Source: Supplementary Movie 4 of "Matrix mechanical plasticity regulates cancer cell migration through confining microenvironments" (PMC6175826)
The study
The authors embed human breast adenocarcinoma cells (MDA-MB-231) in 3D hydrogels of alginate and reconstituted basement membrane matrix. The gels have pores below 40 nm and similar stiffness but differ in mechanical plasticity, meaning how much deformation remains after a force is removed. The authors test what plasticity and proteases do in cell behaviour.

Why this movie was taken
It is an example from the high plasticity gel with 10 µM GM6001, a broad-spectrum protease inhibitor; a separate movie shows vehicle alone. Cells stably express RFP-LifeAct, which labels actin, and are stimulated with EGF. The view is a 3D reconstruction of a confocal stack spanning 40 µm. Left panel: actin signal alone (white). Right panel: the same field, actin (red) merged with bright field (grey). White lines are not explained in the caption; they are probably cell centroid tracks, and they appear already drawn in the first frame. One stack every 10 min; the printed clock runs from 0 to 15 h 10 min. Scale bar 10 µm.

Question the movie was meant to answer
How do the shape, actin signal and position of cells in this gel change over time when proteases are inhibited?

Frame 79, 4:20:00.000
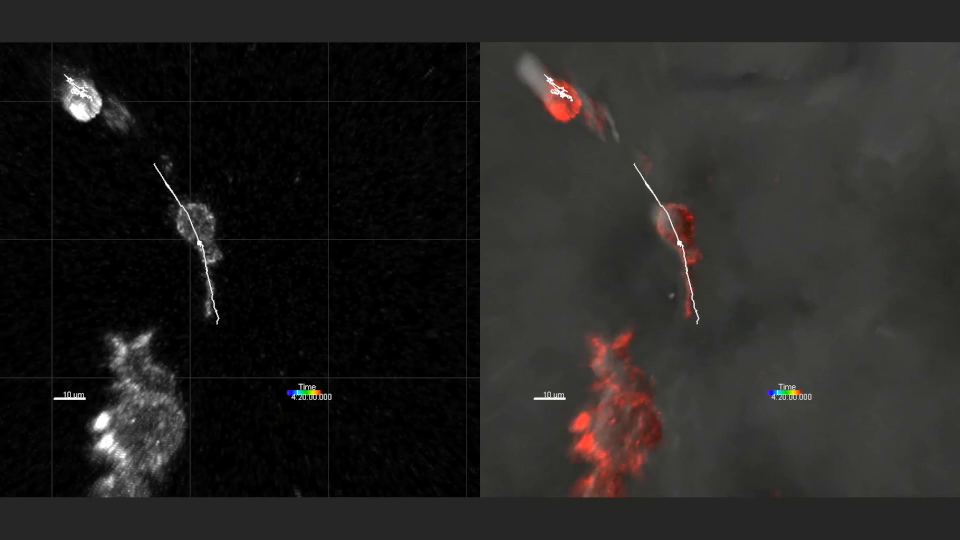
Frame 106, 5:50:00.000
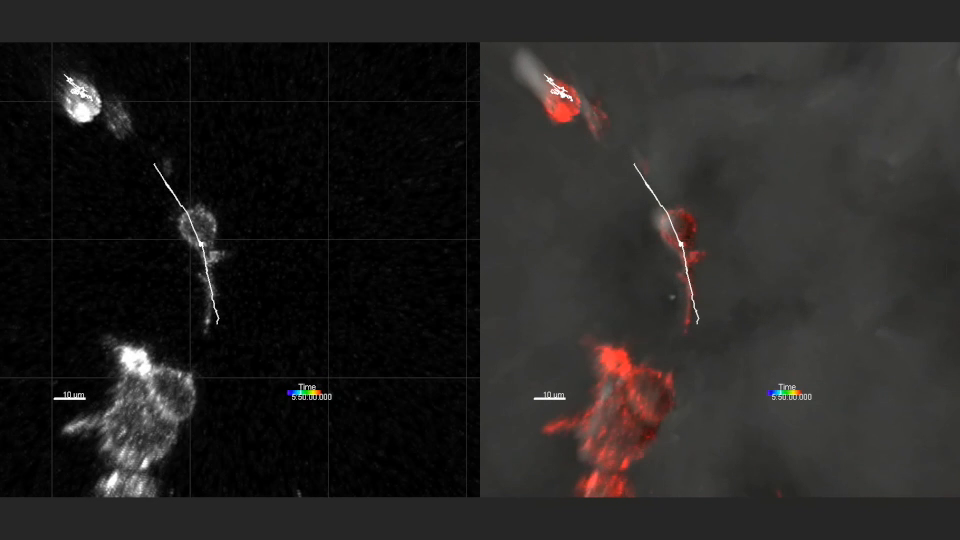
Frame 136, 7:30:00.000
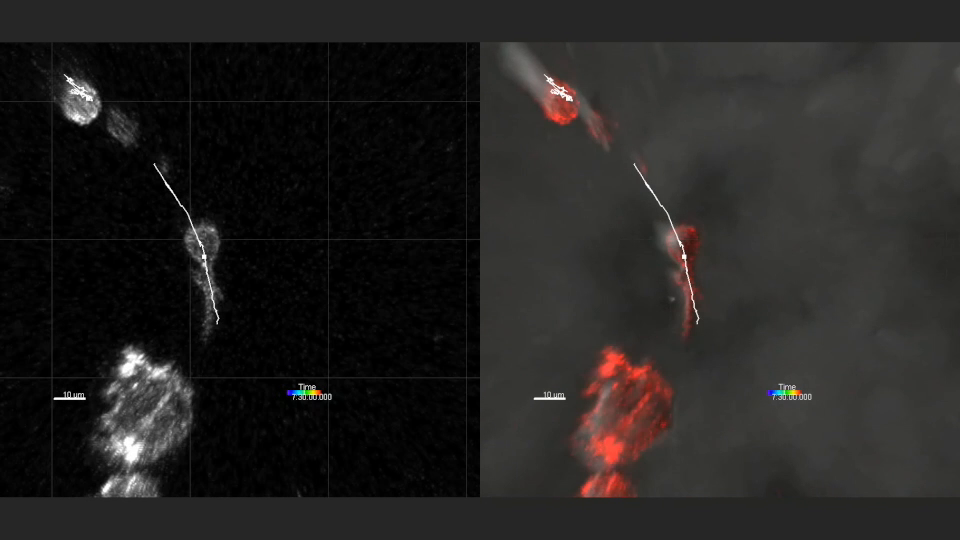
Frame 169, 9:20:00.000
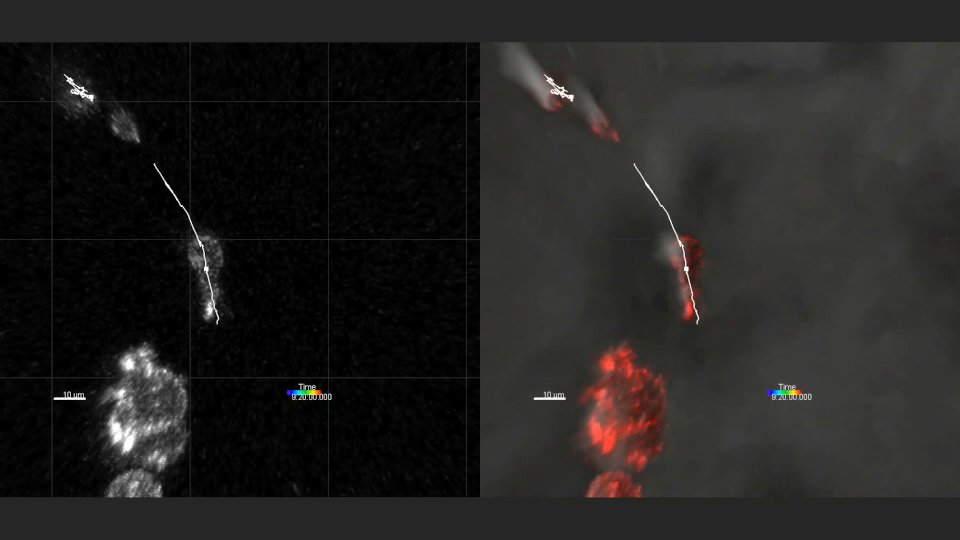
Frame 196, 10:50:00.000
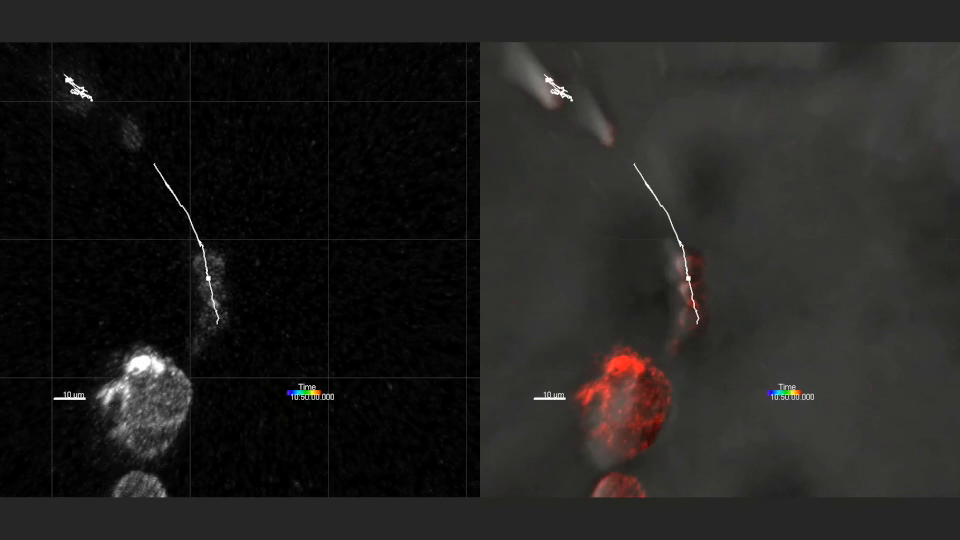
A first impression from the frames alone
The seam-bounded compartment appears to orbit its partner about half a turn in one direction. Seen: at 3:50 the smaller compartment caps the larger mass on the side of the upper protrusion, with a transverse seam. By 5:10 to 6:50 it lies to one side as a round, actin-ringed body. At 7:20 to 7:30 it is not separable. From 8:10 to 8:40 it lies lower on that same side behind an oblique seam, and from 9:20 to 10:20 it is opposite its starting side with the seam transverse again. The successive positions run in one rotational sense, roughly half a turn in about 6.5 h, while the group does not travel. The notes described separate seam changes but not one continuous rotation. Known: paired epithelial cells in basement-membrane gels can rotate coherently, a behaviour usually described as weakened in malignant cells. Inference: two MDA-MB-231 cells may share a cavity in the gel and convert actin activity into rotation instead of translation, which would explain vigorous turnover without net movement. Limits: identity is lost near 7:20, the seam was less ordered before 3:50, and a division or a changing overlap in projection could look similar.

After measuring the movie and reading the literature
Two trapped cancer cells may swap places
In one group of breast cancer cells in a gel with protein-cutting enzymes blocked, the actin line between what look like two touching cells turns by about half a circle in 6.5 hours, in steps, while the group stays put, which suggests that the two cells trade places.

Limits first: this is one group in one movie, without nuclear or membrane label and without the z-stack. Whether its two compartments are two whole cells, the same two throughout, cannot be tested here. No second pair with the inhibitor was available.

A group at the lower left is divided by a bright actin seam. The smaller side lies above the seam at 3:50, upper right from about 5:10 to 7:00, lower right by 8:10 and below by 9:20. Hand-placed at 38 of 40 time points, the seam direction changes 166 deg net by 10:20. A local angle scan agreed within 15 deg at 19 of 22 time points; an unguided automatic search failed. The group moved about 3 um and the background not at all (0.4 px or less).

It is not one continuous orbit. There are three bouts, a stall of about 1.5 h and an uncertain back-swing near 7:40, and in the first hour the seam turned about 47 deg the other way. At 7:20 no seam is visible, and the smaller side is larger afterwards.

The best reading is that two cells exchange positions. Changing overlap in depth, or a third cell, is the main rival. Division is unlikely: no rounding or furrow seen, and still two compartments. Whether the cells slide past each other or turn as one body is open. Rim actin stayed in place in five of six window comparisons, but over the full half turn a turned pattern fitted better. Actin as the cause, and rotation replacing translation, are untested.

The other movies give no repeat: 0 of 3 resolved pairs, none with the inhibitor, made a half turn. Movie 6 shows the same group and agrees, but is the same recording.

The source paper tracks single centroids and does not describe turning pairs in the text searched, Figs 2, 3 and 4, Supplementary Figs 4, 5 and 6 (upper page), or the review file. The behaviour itself is known for this line: 57 pairs on flat culture almost always rotated, with reversals and place-swapping (PMC8491951). What remains new is a single, slower 3D example with proteases inhibited. The deciding test is two-colour cells with nuclear labels, followed in 3D with and without GM6001.

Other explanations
1) Changing overlap in projection, with depth shifts of two cells or a third cell coming into view near 7:20 (about 23%). For: identity gap, size jump, oblique rendering, late loss of actin signal at lower left. Against: smooth same-sense turning twice, at 4:10-5:30 and 8:20-9:20.
2) One cell with a moving lobe and internal actin band (about 9%). For: no nuclear marker. Against: compartment up to 0.4 of area, actin-ringed, lasting hours.
3) Division near 7:20 (about 5%). For: straight new seam at 7:30. Against: no rounding or furrow seen, area roughly unchanged, two compartments and not three afterwards.
4) Stage drift, camera turn or focal drift (about 3%). Against: background shift 0.4 px or less. Depth drift itself was not measured.
Rigid rotation of the pair is a variant of the best explanation; not excluded.

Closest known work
PMC8491951 (opened at passages), the nearest: 57 MDA-MB-231 doublets on 2D culture 'almost invariably' rotate, period 305 +/- 371 min, with abrupt reversals, described as position swapping and not rigid rotation. Same: cell line, pair turning, reversals, fast and slow phases. Left as new: one example in a 3D nanoporous gel with GM6001, slower (half a turn in about 6.5 h).
PMC3277511 (Tanner 2012; NOT opened, known from the discussion in PMC8491951): coherent angular motion of human breast epithelial cells, E-cadherin dependent.
PMC7985374 (opened at passages): MDA-MB-231 doublets in confined spaces; no 'rotat' match.
PMC4686989 (search opening only): model of coherent rotation under confinement.
A further search on pairs turning in viscoelastic alginate gels gave nothing relevant.

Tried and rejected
Automatic seam search failed on visible seams. Splices rejected. Stage drift rejected. Steady continuous rotation rejected. My earlier claim that rim actin stays fixed through the whole turn was narrowed after a direct test with a positive control: it holds in 5 of 6 window pairs but reverses across the full span. My earlier statement that rigid rotation is disproved is withdrawn. Hand-over of the upper protrusion is not measured: the neck shifts only from about x = 131 to 145-153, which does not identify its owner. Movie 6 as replicate rejected (same field). The first reader's premise of weakened pair rotation in malignant cells does not hold for this line in 2D.

